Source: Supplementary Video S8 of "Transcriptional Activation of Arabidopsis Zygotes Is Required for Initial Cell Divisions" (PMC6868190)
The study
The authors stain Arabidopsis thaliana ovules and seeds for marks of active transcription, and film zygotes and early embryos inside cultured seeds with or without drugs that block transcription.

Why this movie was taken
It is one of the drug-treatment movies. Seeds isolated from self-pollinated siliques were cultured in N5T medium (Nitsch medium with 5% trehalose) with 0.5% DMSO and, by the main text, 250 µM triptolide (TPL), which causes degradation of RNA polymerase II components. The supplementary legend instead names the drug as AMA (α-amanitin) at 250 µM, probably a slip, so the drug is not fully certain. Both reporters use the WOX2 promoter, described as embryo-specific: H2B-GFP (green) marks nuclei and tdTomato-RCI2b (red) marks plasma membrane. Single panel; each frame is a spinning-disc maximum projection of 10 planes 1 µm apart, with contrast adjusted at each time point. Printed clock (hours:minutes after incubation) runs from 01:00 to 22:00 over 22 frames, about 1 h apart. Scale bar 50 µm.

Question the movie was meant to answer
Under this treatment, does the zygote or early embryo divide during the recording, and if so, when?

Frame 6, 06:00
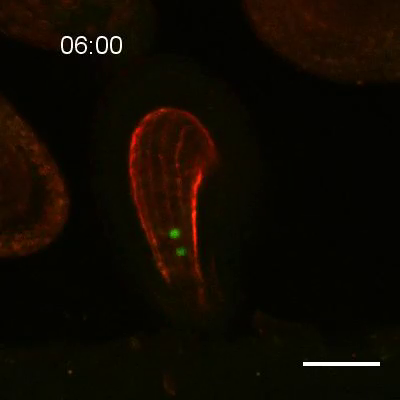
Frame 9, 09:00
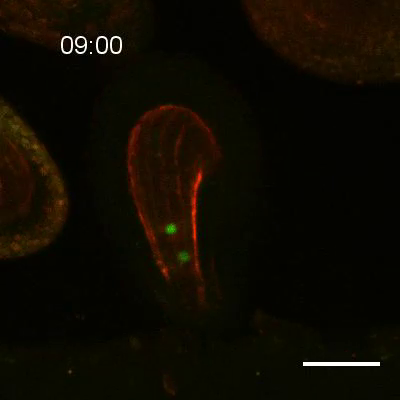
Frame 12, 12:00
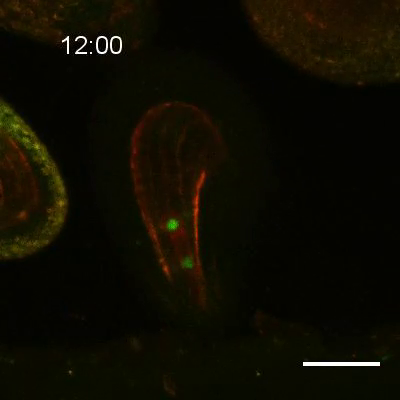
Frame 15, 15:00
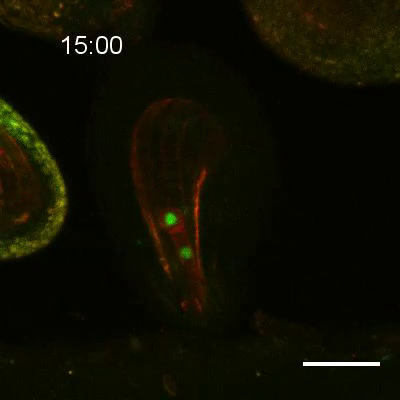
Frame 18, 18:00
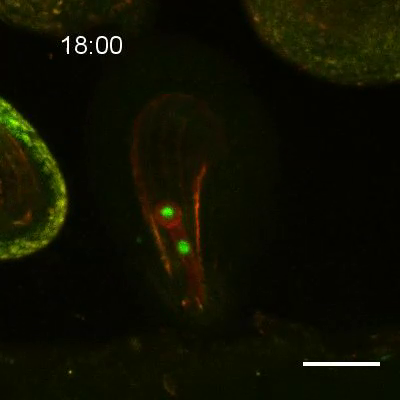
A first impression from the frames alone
One division goes through on time in drug, then the second cycle stretches beyond 16 hours without cell death. Seen: the single H2B-GFP nucleus becomes compact at 05:00 and is two masses at 06:00; no second separated pair is resolved by 22:00, while both daughters stay intact and keep reporter signal. The notes put the second division in the study's DMSO embryo at about 5-6 h. Inference: the first division may have been provisioned before drug action (stored RNA or protein, or a commitment point already passed), with the next cycle needing new transcripts. The slip between an embryo that divides here and a nucleus that stays single at 500 µM triptolide may reflect dose or how close the zygote was to mitosis when treated. Slow drug entry or general toxicity explains the same pattern.

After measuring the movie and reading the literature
Delayed, not absent, second division in drug-treated embryo
In this one drug-treated seed the fertilised egg divides at about 5-6 h and its upper daughter probably divides again by 21 h, about twice the normal interval, while the lower daughter still has one nucleus when recording ends at 22 h; this delay is what the authors already report.

What cannot be tested here comes first: there is no polymerase staining of treated seeds, no cell-cycle reporter, no washout and no time since fertilisation, so the cause of the delay is inferred throughout. The movie is one embryo.

Its first division is clear. The zygote nucleus, elongated for four hours, condenses at 05:00 and is two masses at 06:00. 'On time' cannot be judged, though the DMSO seed divides at the same clock time.

The claim of no second division by 22:00 probably fails for one of the two daughters. The apical mass is two-lobed at 21:00. Across all 15 earlier frames its axis ratio is 1.04-1.22; it then becomes 1.72 and 1.51. Two nuclei fit threefold better than one at 21:00, beyond any of the single-nucleus controls, which reach 1.45. Against this, the profile shows a shoulder and no valley, the fit at 22:00 is no better than for single nuclei, the apical mass jumps between frames, and no new wall is visible. I put a real apical division at about 0.8. A daughter pair overlapping along the line of sight, as in the untreated and DMSO movies, explains the weak separation. The apical interval would be about 15 hours; the basal cell stays single for at least 16.

The delay is clear against DMSO, where daughters divide after 5-6 hours. One of three other inhibitor movies repeats division followed by a long cycle (11-12 hours); the other two keep one nucleus.

The paper reports this. Fig. 3f shows this seed, labelled delayed; 33 of 63 embryos at this dose were delayed, with median 15 hours against 7.75 in DMSO. The supplementary legend calling it arrested is contradicted by figure, text and pixels.

The likeliest cause is a zygote close to mitosis when drug arrived, then a cycle slowed by incomplete inhibition (0.6). Embryo membrane signal doubles while endosperm signal falls, showing a living embryo but not proving transcription. Slow entry is not separable from this. Stored provisions are not a general rule, since 20 of 63 embryos arrested. Toxicity and loss of supporting tissue remain open, as the authors concede.

The only unremarked detail is order: apical before basal in this embryo, basal first in one DMSO and one α-amanitin embryo. That is a weak lead. Scoring both daughters separately in the authors' existing recordings would settle it.

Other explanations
1) Slow drug entry, so the first division precedes effective inhibition: overlaps the best explanation, not separable here; about 0.5 as a contributor. 2) General toxicity or loss of endosperm/integument support: the authors cannot completely exclude supporting tissue; about 0.25. Against: about 80% survival in every condition; this embryo brightens. 3) Stored RNA or protein suffices for the first division but not the second (first reader): about 0.2. Against a general rule: 20 of 63 embryos at this dose were arrested and S7's zygote stays single. 4) The 21:00 lobe is stack motion or one misshapen nucleus: about 0.2. For: frame jump, no valley, weak 22:00 fit. Against: basal nucleus not doubled, image shift 1.5 px against 7.5 px lobe separation, gain 3.0 against at most 1.45 in any single-nucleus fit on S8 basal, S10 or S3. 5) Arrest of both daughters: unlikely if the lobe is a pair; open for the basal cell, since recording ends.

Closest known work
PMC6868190 (source; opened): same seed, phenotype and broad explanation; left over are only the division times of this embryo and the order of its daughters. It cites RNAi knock-down of RNA polymerase II delaying embryogenesis (its ref. 22, not opened). PMC10095797 (opened, passages): nearest other paper; live Arabidopsis zygote division in cultured ovules, apical lineage said to be more proliferative than basal; no transcription block. PMC7070050 (not opened, abstract opening): de novo transcription in apical and basal lineages; no inhibitor film mentioned there.

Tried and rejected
Repeated or spliced frame: ordinary frame differences. Seed drift: 1.5 px at 20:00-21:00, though the apical mass itself moves more. Axis ratio as sole test: rejected, single S10 nuclei reach 1.52-1.59 by half-maximum shape. Two-nucleus fit on all apical frames and on single and paired controls: 21:00 passes, 22:00 does not by residual alone. Absolute green as evidence of transcription: rejected (changing contrast, saturation). Halving of H2B at the second division: untestable in an overlapping projection. Searches for triptolide in plant embryos and basal/apical order found nothing closer.

